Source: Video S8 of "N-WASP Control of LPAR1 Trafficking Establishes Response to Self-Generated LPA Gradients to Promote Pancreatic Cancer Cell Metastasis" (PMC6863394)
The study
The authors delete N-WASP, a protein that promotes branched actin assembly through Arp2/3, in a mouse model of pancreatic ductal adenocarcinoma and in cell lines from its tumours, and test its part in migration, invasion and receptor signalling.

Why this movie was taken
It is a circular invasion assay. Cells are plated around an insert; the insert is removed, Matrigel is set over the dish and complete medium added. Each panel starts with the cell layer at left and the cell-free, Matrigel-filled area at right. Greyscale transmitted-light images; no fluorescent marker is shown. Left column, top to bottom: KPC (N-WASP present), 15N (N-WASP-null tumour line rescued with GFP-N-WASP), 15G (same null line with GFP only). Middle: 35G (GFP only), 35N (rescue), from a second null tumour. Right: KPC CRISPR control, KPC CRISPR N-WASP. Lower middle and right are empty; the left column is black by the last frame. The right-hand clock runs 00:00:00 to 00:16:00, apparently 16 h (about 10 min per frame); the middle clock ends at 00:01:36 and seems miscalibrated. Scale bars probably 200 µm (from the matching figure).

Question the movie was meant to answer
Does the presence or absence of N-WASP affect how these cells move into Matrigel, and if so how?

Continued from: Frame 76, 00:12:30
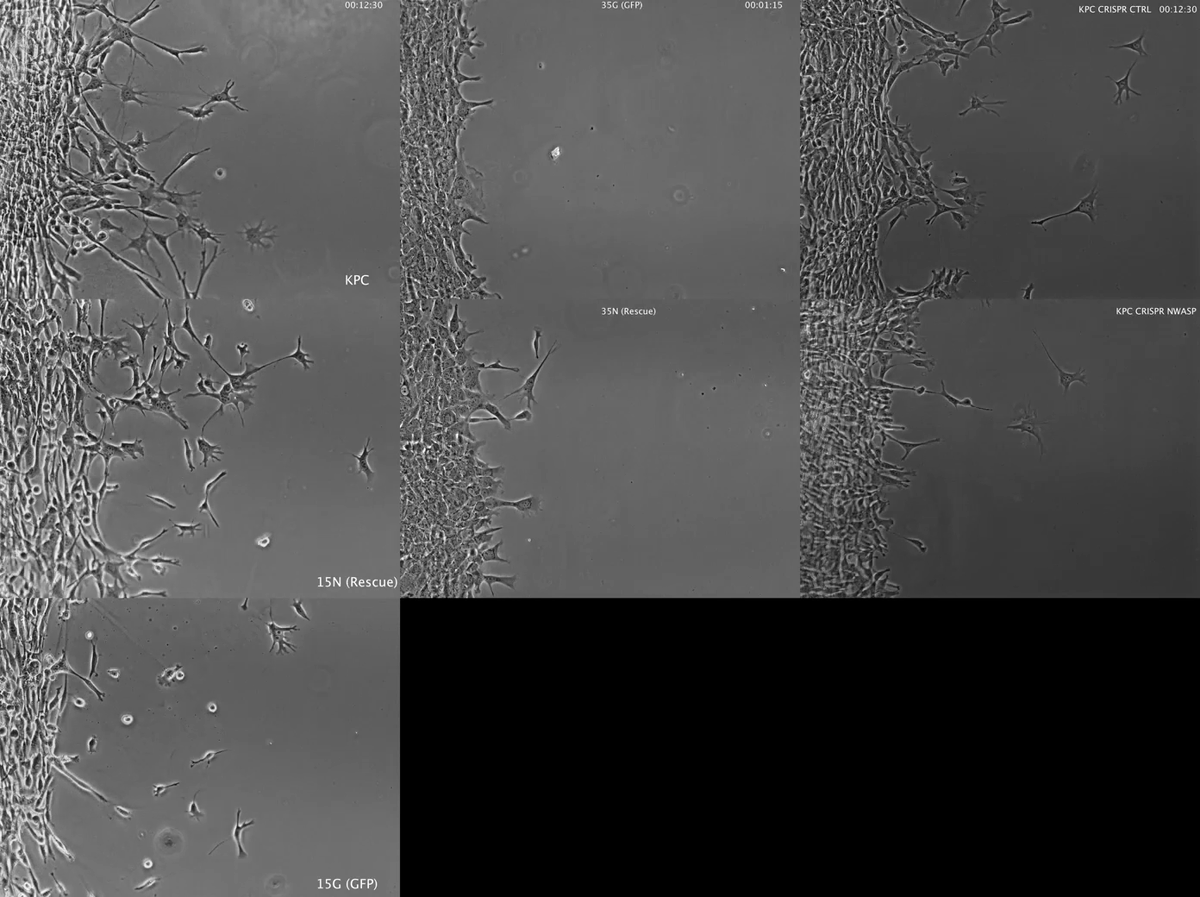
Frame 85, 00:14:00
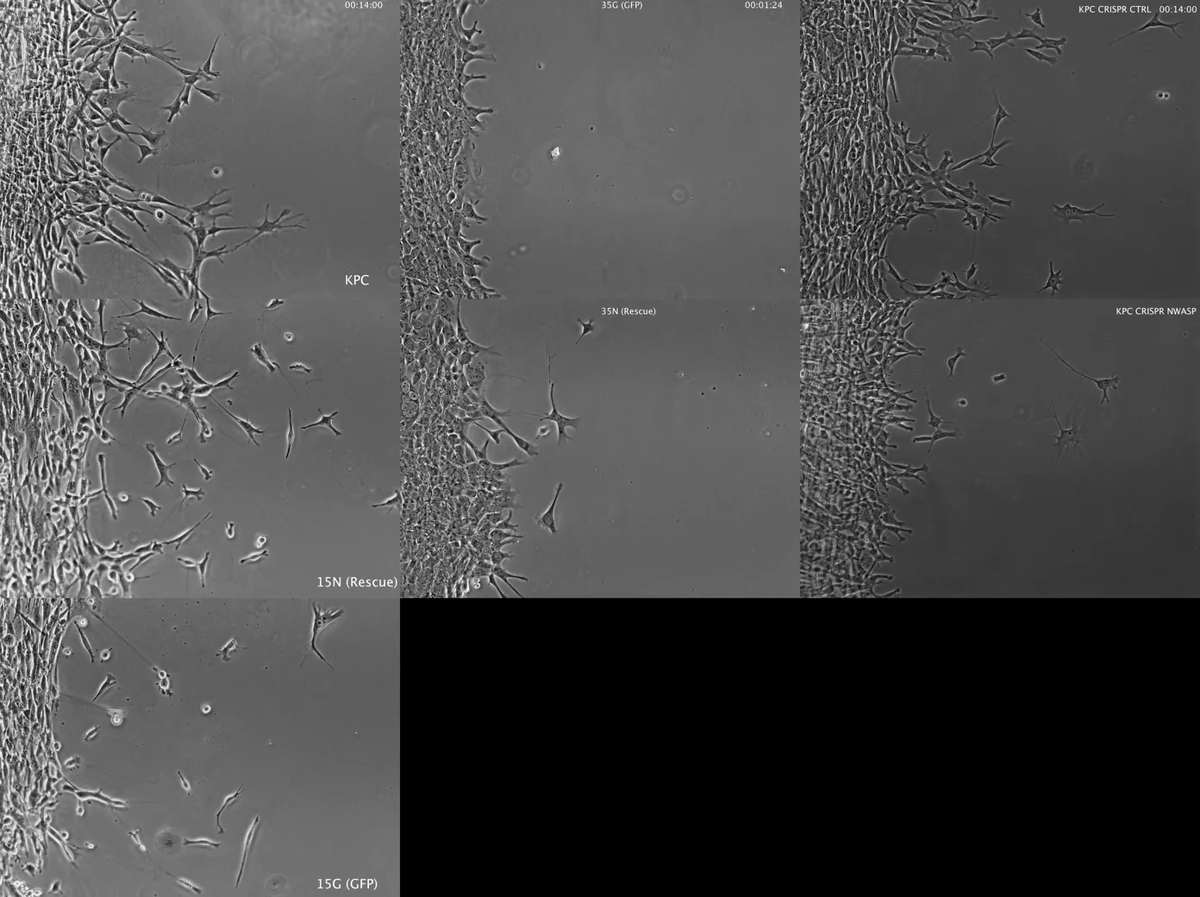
Free cells keep dividing as well as travelling. A far-out CRISPR control cell moves outward, rounds up and within about 30 minutes becomes two small bodies, probably a mitosis. A round 15N cell likewise becomes a close pair that later spreads. Rounding in null 15G looks different: its close pairs form when separate round cells come together, while two or more cells stay round and nearly still through the interval and one keeps blebbing. That fits lost grip or dying better than mitosis. One 15N cell also stays round for over two hours, so prolonged rounding is not exclusive to null cells. Cell number in the gel is therefore not a pure measure of invasion.

The 15N leader cycles through compact body, star and fork to the field's edge, while a tip cell draws out a thin tether to its group and then separates. In 35N the broad-fronted cell tears free within about ten minutes and lies as a flat spindle, joining a few smaller cells already out. 35G still only makes spikes, despite the hours it has had.

Once free, null cells keep travelling: both leading CRISPR N-WASP cells advance, one trailing a long tail, while the control's deepest cell gains nothing. The many-armed 15G cell moves on about as far as the 15N leader, although another 15G cell merely stretches into a spindle.

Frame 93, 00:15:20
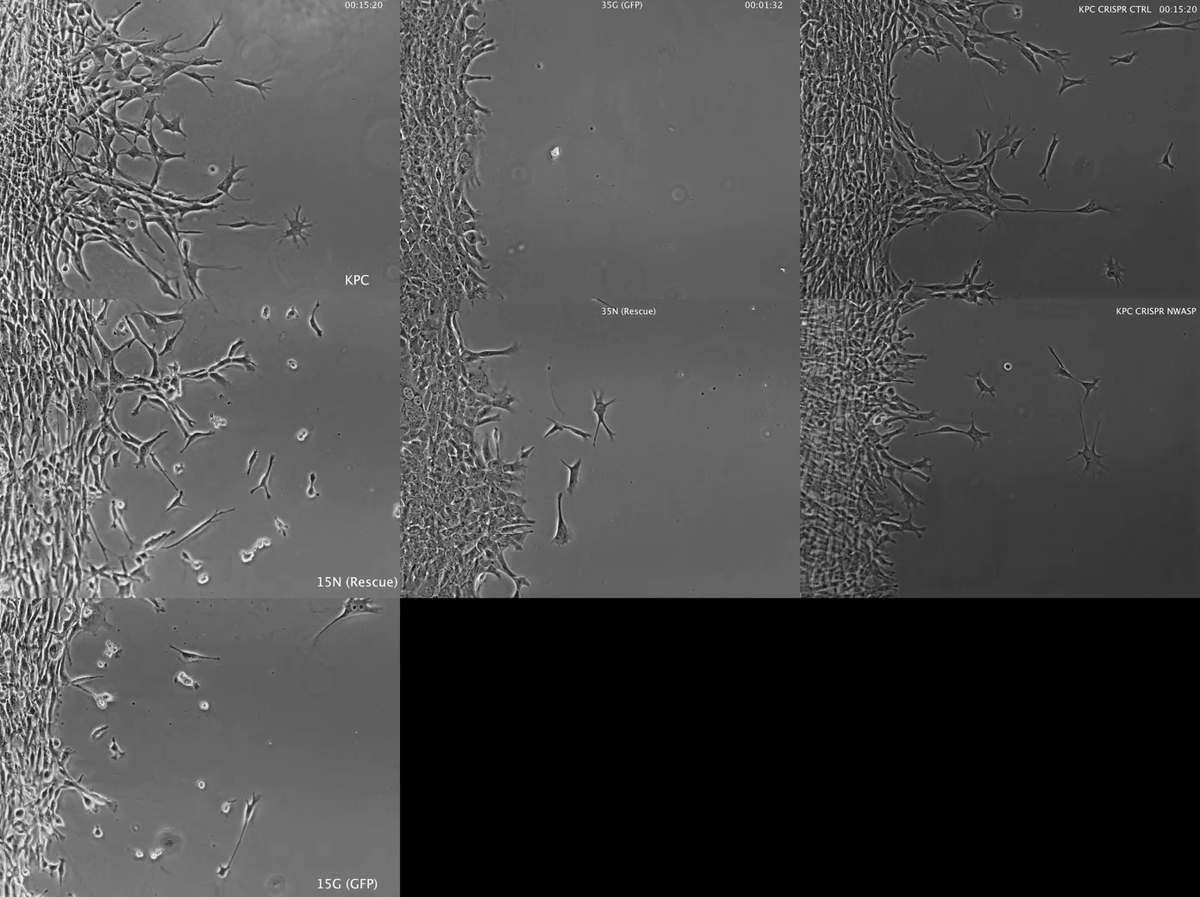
Division still interrupts travel in free cells of both genotypes. The leading CRISPR N-WASP cell rounds up with its long tail still attached, draws the tail in, elongates and then lies as two spread cells with little outward gain, probably after mitosis; one nearly meets long processes sent up by the star-shaped cell beside it. Another null cell behind it rounds up and stays round for about an hour. The 15N star likewise stretches, respreads, then rounds and becomes a close pair, and a round free 35N cell becomes two that spread end to end. Neither mitosis nor re-spreading seems to need N-WASP.

N-WASP-positive cells still feed the gel. In KPC the strands thicken and leading cells come free, one with many radial arms. The CRISPR control tongue thickens too, partly because a star that had been free draws back into it and leaves a thin fibre behind, while a cell ahead of it draws out a long, straight tail. In 35N more cells leave and the upper leader advances, whereas 35G still releases none clearly.

Null 15G is mixed: its fan-fronted cell moves on with a long tail, but several elongated cells round up and its longest strand shortens. Other CRISPR N-WASP cells extend outward in a tethered line near the margin, so escape there remains slow rather than blocked.

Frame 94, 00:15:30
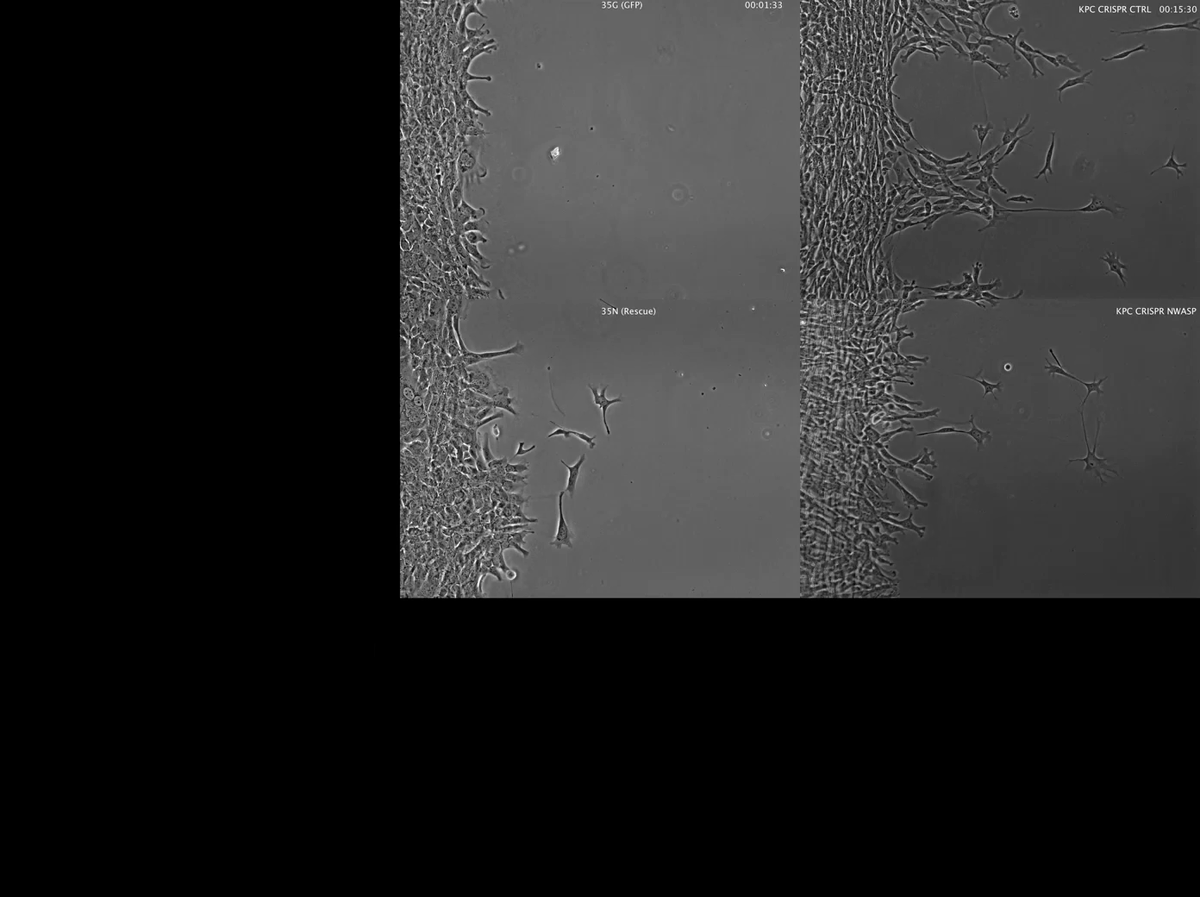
Over these ten minutes, free cells reshape far more than they travel, as expected if protrusion and retraction cycle faster than the body moves. Among CRISPR control cells, two cells ahead of the upper group lengthen into spindles, while a far-out small cell spreads into a star. A triangular cell at the edge of the tongue now reaches the thin fibre that another cell left when it drew back. It may be using that remnant as a track, or merely touching it.

In 35N, the leading cell draws in one rear leg but keeps another, and the two lower free cells appear to touch end to end. Free cells can therefore make contact again, though whether they adhere is unclear. 35G still shows only marginal spikes.

The CRISPR N-WASP pair stays joined by its thin processes, and the tethered cell gains little, so nothing here alters the slower-escape reading. The KPC, 15N and 15G recordings have ended, so their comparison rests at 15 h 20 min.

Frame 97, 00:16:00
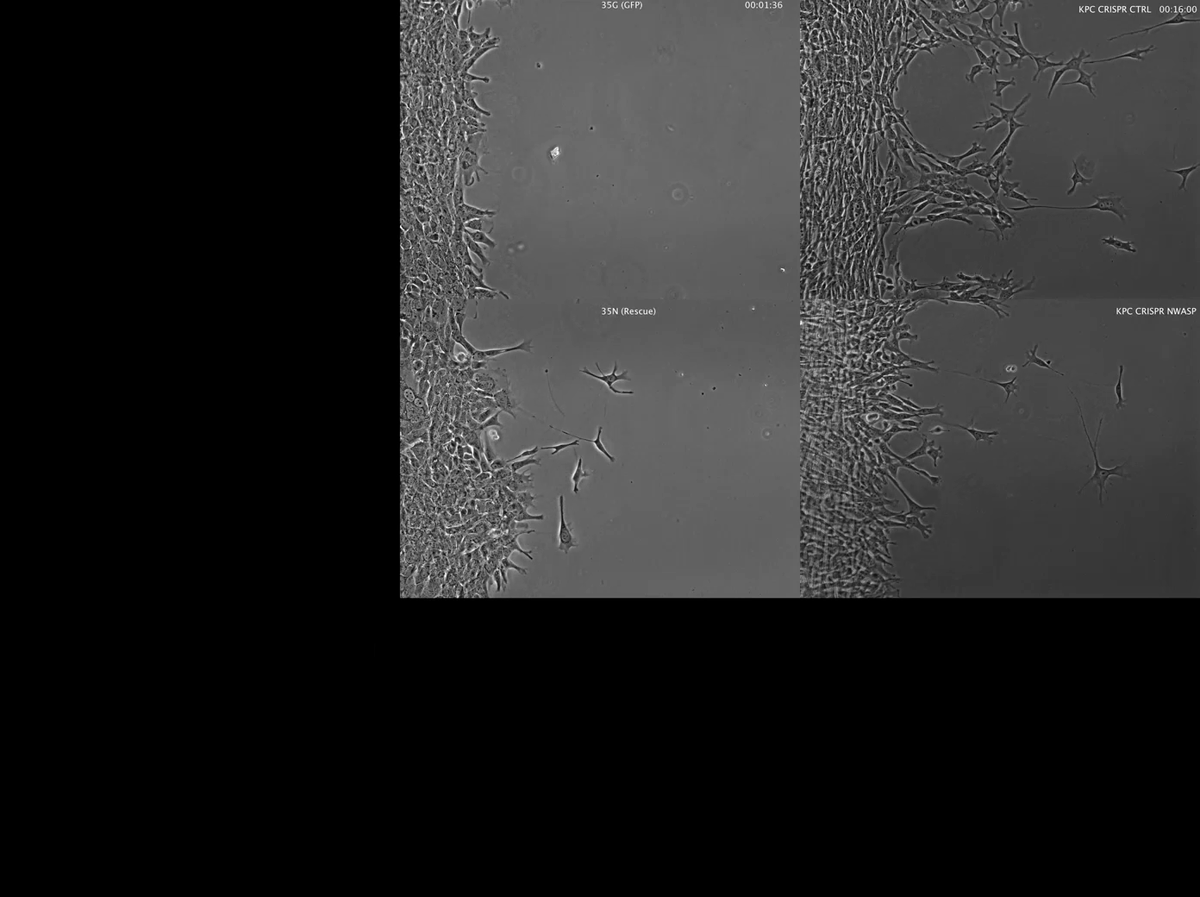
The free cells finish the movie still cycling through grip and release. The 35N leader pulls in its remaining rear leg and spreads new arms. Below it, the two cells that lay end to end, probably sisters, move apart, the front one forked and trailing a long, thin thread. The two lower 35N cells I saw touching now lie apart, so that contact was brief.

CRISPR control cells keep dispersing ahead of the upper group, and one spindle becomes a star farther out. In the CRISPR N-WASP panel, the tethered cell's rear thins to a thread, and the joined sister cells draw apart, still linked by fine processes until late. One retracts toward the sheet, so reshaping there is not all advance. The round null cell nearby becomes two bodies in the last ten minutes, another probable mitosis.

35G ends with spikes but no clearly escaped cell. Overall, N-WASP appears to help cells turn protrusion into release from the sheet: strongly in the 35 pair and clearly, as a delay and a shortfall, in the CRISPR pair. In the 15 pair null cells escaped early and in numbers; what they lacked was lasting strands and, for many, a spread shape. The farthest free null cells travelled about as far per hour as N-WASP-positive ones, probably using other actin regulators. One field per line cannot exclude density or clonal effects.

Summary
Pancreatic tumour cells invade by extending actin-driven arms, gripping the matrix, contracting, and releasing the rear. At 0 h every sheet faces cell-free Matrigel. Over the first 40 minutes cells mostly fill gaps in their own layers. By 2 h 40 min pointed arms enter the gel, and two null 15G cells are already free, the first in any panel. CRISPR control cells escape by about 3 h 20 min, 15N by 3 h 30 min and KPC after 4 h. The CRISPR N-WASP sheet makes spikes first and releases its first clear single cell at about 5 h 40 min.

From 8 to 11 h, free cells alternate probing with advance, while KPC and 15N cells follow leaders in connected strands. 35N cells escape from about 11 h; 35G releases none clearly by 16 h. Cells in the gel round up and probably divide in both genotypes, but several null 15G cells stay round and still for hours. KPC, 15N and 15G are last seen at 15 h 20 min. At 16 h, CRISPR control cells form broad joined tongues with free cells ahead, whereas CRISPR N-WASP has a few free cells ahead of a spiky margin.

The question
Partly. N-WASP appears to promote release from the sheet and the build-up of joined strands, but is not strictly required for entry, escape, travel or division. The 35 pair is clearest: at 14 and 16 h, 35N has several free cells and 35G only spikes. In the CRISPR pair, null cells leave more than two hours later and fewer in number, yet the leaders then travel as far as control cells over the same intervals. The 15 pair does not show fewer escapes: 15G leaves first and scatters about as many free cells, but lacks thick strands and has more lasting round cells, while its best cell moves as fast as the 15N leader. The direction agrees with other work, in which N-WASP knockdown reduced invasion of pancreatic cancer cells (PMC10972719). One field per line, unequal packing and clonal differences limit certainty, and the movie cannot show the mechanism.

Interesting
1. Null sheets protrude vigorously but release cells late or not at all (35G, CRISPR N-WASP), and many free 15G cells extend in varied directions. The fault could be in traction, or in sensing an outward cue: melanoma cells in this same kind of assay invade along LPA gradients they make themselves (PMC5665449). Low to moderate confidence. Test: track time of release, speed and outward directionality separately, add LPA receptor inhibitors, and measure traction.

2. N-WASP-positive cells build lasting strands and tongues (KPC and 15N at 10 h 40 min, CRISPR control at 16 h), whereas 15G's long strand sheds its tip cell and shortens. Null cells still make small linked groups, as CRISPR N-WASP does by 10 h 40 min, so linkage itself survives. Followers may use opened tracks, or adhere to leaders. Moderate confidence in the pattern, low in its cause. Test: ablate leaders, image cadherins, and label the matrix to reveal tracks and degradation.

3. Rounding has two meanings. Some cells split within about 30 minutes of rounding (CRISPR control, 14 h); at least three null 15G cells stay round for over an hour and a half, two of them still round near the end, against one in 15N. N-WASP loss may weaken spreading or survival in that line. Moderate confidence in the difference, low in its cause. Test: H2B and death reporters, adhesion imaging, and a proliferation block during the assay.

